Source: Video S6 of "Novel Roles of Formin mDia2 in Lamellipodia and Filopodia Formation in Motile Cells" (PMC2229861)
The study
The authors deplete mDia2, or express full-length or mutant forms of it, in cultured cells and use light and electron microscopy to ask what this actin-nucleating protein does in protrusions of the cell edge (sheet-like lamellipodia and finger-like filopodia).

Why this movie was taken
Other films in the paper use a constitutively active mutant of mDia2; this one shows the full-length protein, which is normally autoinhibited, for comparison. Live B16F1 mouse melanoma cells express GFP-tagged full-length mDia2. The grey-scale signal is GFP fluorescence, so brightness reports where the tagged protein is; there is no separate actin or membrane marker. Two panels sit side by side, apparently two separate recordings, each with its own clock (apparently min:s): left 0:00 to 0:54, right 0:00 to 1:30, so over 19 frames about 3 s and 5 s per frame if evenly spaced. White arrows were added by the authors. No scale bar is visible in the frames supplied.

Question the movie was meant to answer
Where is full-length GFP-mDia2 at the cell edge, and does its distribution change over time?

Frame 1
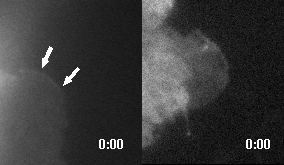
B16F1 melanoma cells crawl by pushing out lamellipodia, thin sheets of branched actin, and filopodia, fingers of bundled actin; in both, filaments grow with their barbed ends against the membrane. mDia2 is a formin dimer: its FH2 domains nucleate filaments and stay on the growing barbed end while FH1 feeds in profilin-actin. In the full-length protein the C-terminal DAD folds back onto the N-terminal inhibitory region until a Rho-family GTPase such as Rif, Cdc42 or Rho helps release it. The experiment therefore asks whether a regulated formin, mostly off, still reaches the edge where filaments elongate.

At the start, most GFP-mDia2 sits in the cell body, as expected for a largely inactive cytosolic pool, though the body's greater thickness also adds brightness. The left cell carries a faint, thin line of mDia2 along the curved margin of its sheet, where the arrows point, suggesting that a small fraction is at the membrane. The right cell has a broad, thin protrusion with a weak, uneven rim and a brighter patch just behind its margin, perhaps a cluster or a small ruffle. A slender process beside it ends in a spot of mDia2, consistent with formin at a filopodial tip, although a retraction fibre is possible. Whether either edge is advancing cannot yet be told.

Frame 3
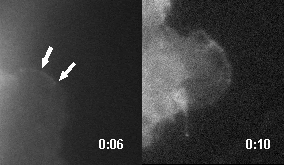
In the right cell, full-length mDia2 is becoming more concentrated at the front as the sheet pushes out. Over 10 s the margin advances slightly, and its weak, patchy rim becomes a clearer, more continuous line along the outer arc. Diffusion from the large cytosolic pool could supply this within seconds, with GTPase-opened molecules then held at the membrane or on growing barbed ends; the signal alone cannot say which, or whether mDia2 drives the advance. The patch behind the margin shifts outward and nearly merges with the rim. Lamellipodial actin normally flows rearward, so this argues against mDia2 riding passively on that network, though a small ruffle flattening forward would look similar.

The slender process keeps its mDia2 tip spot and roughly its length, so neither rapid extension nor retraction is evident. In the left cell, the thin mDia2 line persists, but the author's lower arrow moves along the margin toward the other, suggesting that the enriched stretch is shortening.

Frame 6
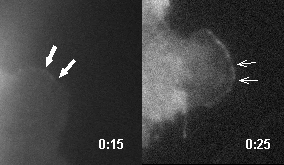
Full-length mDia2 stays at the front of the right cell's sheet as that front creeps outward. Within 5 s the patch behind the margin has joined the rim, and mDia2 then holds as a thin, beaded line along the upper arc, moving with the edge rather than falling behind. That is what membrane-held or barbed-end-bound formin would do; a sheet that merely thickened at its edge would be less likely to give so thin a line.

Along the margin, mDia2 may also be gathering. The authors' new arrows in the right cell bracket a dim stretch of rim and close in on it by 0:25, when a short mDia2 segment is clearer between them. The left cell's line, faint but distinct along the margin, likewise shortens from its outer end as the arrows close. Tilted filaments growing against the membrane could carry bound formin sideways until their ends meet, but loss from the flanks would also shorten the stretch. No new filopodium has emerged there.

The slender process tilts slightly, and its tip signal becomes a short streak.

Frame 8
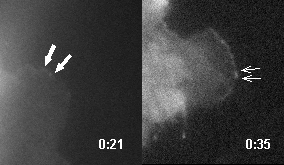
Full-length mDia2 is condensing into a spot at the foremost point of the right cell's margin. The short segment between the arrows becomes brighter and more compact over 10 s, shrinking mainly from its upper end, while the lower end hardly shifts along the edge. Its peak rises by about half while the summed rim signal of that stretch stays roughly constant. Loss from the flanks alone would shorten the segment without brightening it, so this favours gathering, though fresh recruitment balanced by loss remains possible. The upper arc meanwhile dims and looks more beaded, which could reflect unbinding or lateral transfer.

The margin creeps forward and turns slightly angular at the spot. Probably, mDia2-bearing barbed ends are meeting there and elongating together, as in filopodium initiation by convergence of lamellipodial filaments, but no finger projects yet.

In the left cell, the lower arrow again closes on the upper, and a faint but distinct mDia2 dot marks the outer end of the shortening line, consistent with similar clustering. The slender process keeps its length; its tip signal is again a compact spot and is brightening, so mDia2 is probably accumulating there too.

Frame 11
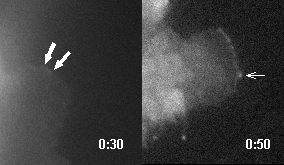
In the right cell, mDia2 has finished condensing into a single spot, which now rides outward on the advancing margin. The authors' two arrows are replaced by one at 0:40. By 0:50 the spot has hardly shifted sideways but projects slightly beyond the rim on either side. The edge there is thus advancing a little faster than its flanks, as expected if clustered formins elongate a small bundle together. This is probably a nascent filopodial tip, though a small bump in the lamellipodium remains possible without an actin marker.

The upper arc moves outward too and is still a traceable line, but its mDia2 keeps declining, while one bead on it persists and slides slowly along the margin toward the spot. The lower flank has nearly lost its rim signal. Transfer into the cluster could explain part of these losses, but the cluster does not brighten further after 0:40, so unbinding probably contributes.

In the left cell, the dot seen at 0:21 is now a short streak between barely closer arrows, still distinct from the margin around it but no brighter; shortening is clear, gathering is not. The slender process keeps its length while its tip spot becomes about a quarter to a third brighter and its shaft stays faint. That suggests continued mDia2 recruitment to the tip, although the tip settling into focus could contribute. A second, dimmer spot lies beyond the cell edge near it.

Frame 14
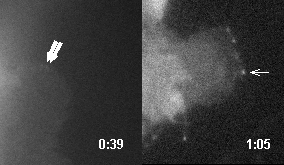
In the right cell, the mDia2 cluster stays intact and rides outward with the edge, and the rest of the front is now breaking into clusters too. Over 15 s the spot moves about as far sideways, toward the upper corner, as it moves forward, and it still leads its immediate flanks on a short pointed extension of the sheet. The persistence of a compact spot at the moving tip fits formins held together on growing barbed ends, although no distinct finger with a shaft has formed.

Along the upper arc, the mDia2 line gives way to separate dots as the upper corner moves outward, faster than the spot, and the arc straightens. The dot nearest the corner continues the bead already sliding along this arc. A diffuse patch midway along the front also shifts toward the leading spot, which supports sideways movement of formin-bearing ends. The arc as a whole loses about a third of its mDia2 signal, however, so loss between dots contributes as well as gathering. Below the spot the flank stops advancing and begins to draw back.

In the left cell, the arrows converge almost completely over a short streak no brighter than before, so the stretch has shortened but mDia2 may simply have left its ends. The slender process keeps its tip spot and length.

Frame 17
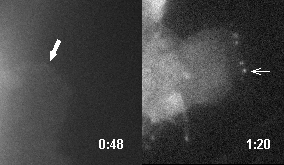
The right cell's front has now resolved its mDia2 into discrete clusters. The beading seen at 1:05 sharpens further, and the line between dots keeps fading, which favours lasting clustering over a passing dimming. The diffuse patch between the upper corner and the leading spot continues to slide toward that spot and compacts into one distinct dot by 1:15, which stays close beside it without fusing. Near the corner, a short mDia2 streak shrinks by 1:15 to a second dot close to the first as the edge there moves outward. Sideways sliding and compaction fit barbed ends converging with their bound formin, but the upper front still loses signal overall, so unbinding between clusters contributes.

The leading spot persists but barely advances after 1:10, so protrusion has slowed there while the corner catches up. The clusters lie just beyond the visible sheet, perhaps on very thin lamellipodium or short bundles; no shafts are resolved.

In the left cell, the authors' arrows merge into one over a mDia2 patch roughly a third as long as the line at 0:06, faint but still distinct. Its peak has not risen, so convergence without loss is not shown. The slender process keeps its tip spot, and its shaft is clearer again.

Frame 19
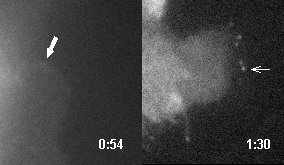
In the right cell, mDia2 clusters now slide along the front more than they advance. Over 10 s the leading spot moves toward its neighbour and slightly inward, shortening their gap by about a fifth without fusing. This fits formin-bearing barbed ends drifting sideways along the membrane, although the edge itself could be shifting. At the corner the outer dot moves outward, but the pair draws no closer, so not every neighbouring pair converges. A faint dot becomes visible farther round the corner. Just behind the leading spots the visible sheet dims and its boundary draws back, leaving the spots standing ahead of it. The cell body and inner sheet do not dim, so general bleaching is unlikely; the lamellipodium there is probably thinning or retracting while the clusters hold their position.

In the left cell, a small, distinct mDia2 dot sits beneath the arrow, the end of a line that has shortened steadily. It is not brighter than the line was, so loss from the flanks may account for much of the change. The slender process keeps its length and tip spot.

Across the movie, full-length mDia2 thus reaches the edge and redistributes from a line into tip-like clusters. This probably reflects filopodium initiation, but no new shafted filopodium forms.

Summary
MDia2 is a formin that nucleates actin filaments and stays on their growing barbed ends. The full-length protein is autoinhibited until Rho-family GTPases help open it, which fits the large signal throughout the cell body and only a small fraction at the edge. In the right cell, a weak, patchy rim at 0:00 becomes a thin mDia2 line by 0:25, moving outward with the advancing sheet. From 0:25 to 0:50 a short segment condenses into one spot that projects slightly beyond its flanks. By 1:05 the upper arc also breaks into dots, some of which slide along the edge, and by 1:30 distinct clusters lie along the front, ahead of a dimming sheet, while advance at the leading spot has stopped. In the left cell, a faint but distinct line shortens steadily from one end to a small dot by 0:54. Probably, barbed ends carrying formin converge into small bundles, as in filopodium initiation, while mDia2 is also lost between them; no new finger with a shaft forms. A pre-existing slender process keeps mDia2 at its tip throughout and gains more between about 0:30 and 0:45.

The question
Full-length GFP-mDia2 lies in a thin line at the front of the protruding sheet and in a spot at the tip of the slender process, and its edge distribution changes from line to clusters within about a minute. The movie answers this clearly for the right cell: 0:25 shows the line, 0:50 the single spot beside a remaining line, and 1:05 and 1:30 the separate dots. The left cell shows the shortening too, but its dot is no brighter than the line was. Why it changes is only partly answered. At the leading spot the stretch brightens while its summed signal holds, which favours gathering; the upper arc loses about three quarters of its rim signal between 0:25 and 1:30, so loss matters there. Without actin or membrane markers neither filament binding nor filopodial identity is shown. In the companion movie of a constitutively active mutant (Video S5) a line also turns into dots, over about 10 min in a different cell, so the redistribution is not peculiar to either form.

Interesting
1. Neighbouring clusters approach without fusing: the leading spot and its neighbour close from 1:10 but remain distinct at 1:30. In fibroblasts, drifting actin bundles merge like a zipper once their tips touch (PMC7296148), so these may need longer, or may resist merging. Confidence is moderate that they stay separate, low on why. Longer, faster imaging with an actin marker, plus fascin depletion, would test this.

2. The slender process keeps mDia2 at its tip for 90 s with little length change, yet the tip spot brightens by more than half from 0:25 to 0:45. Formin may be recruited while polymerization balances rearward flow, or may collect on idle ends or in a retraction fibre; a tip moving into focus is possible. Retention is fairly certain, activity unknown. Photobleaching marks on labelled actin would reveal growth; FRAP of the tip would measure mDia2 turnover.

3. As clusters sharpen, the visible sheet behind them dims and seems to withdraw, leaving dots beyond it by 1:30. The cell body does not dim, so bleaching is unlikely; the edge may be switching from a broad lamellipodium to bundles, or thinning locally, and focus drift is not excluded. Confidence is low to moderate. Membrane, actin and Arp2/3 markers imaged together would distinguish these.

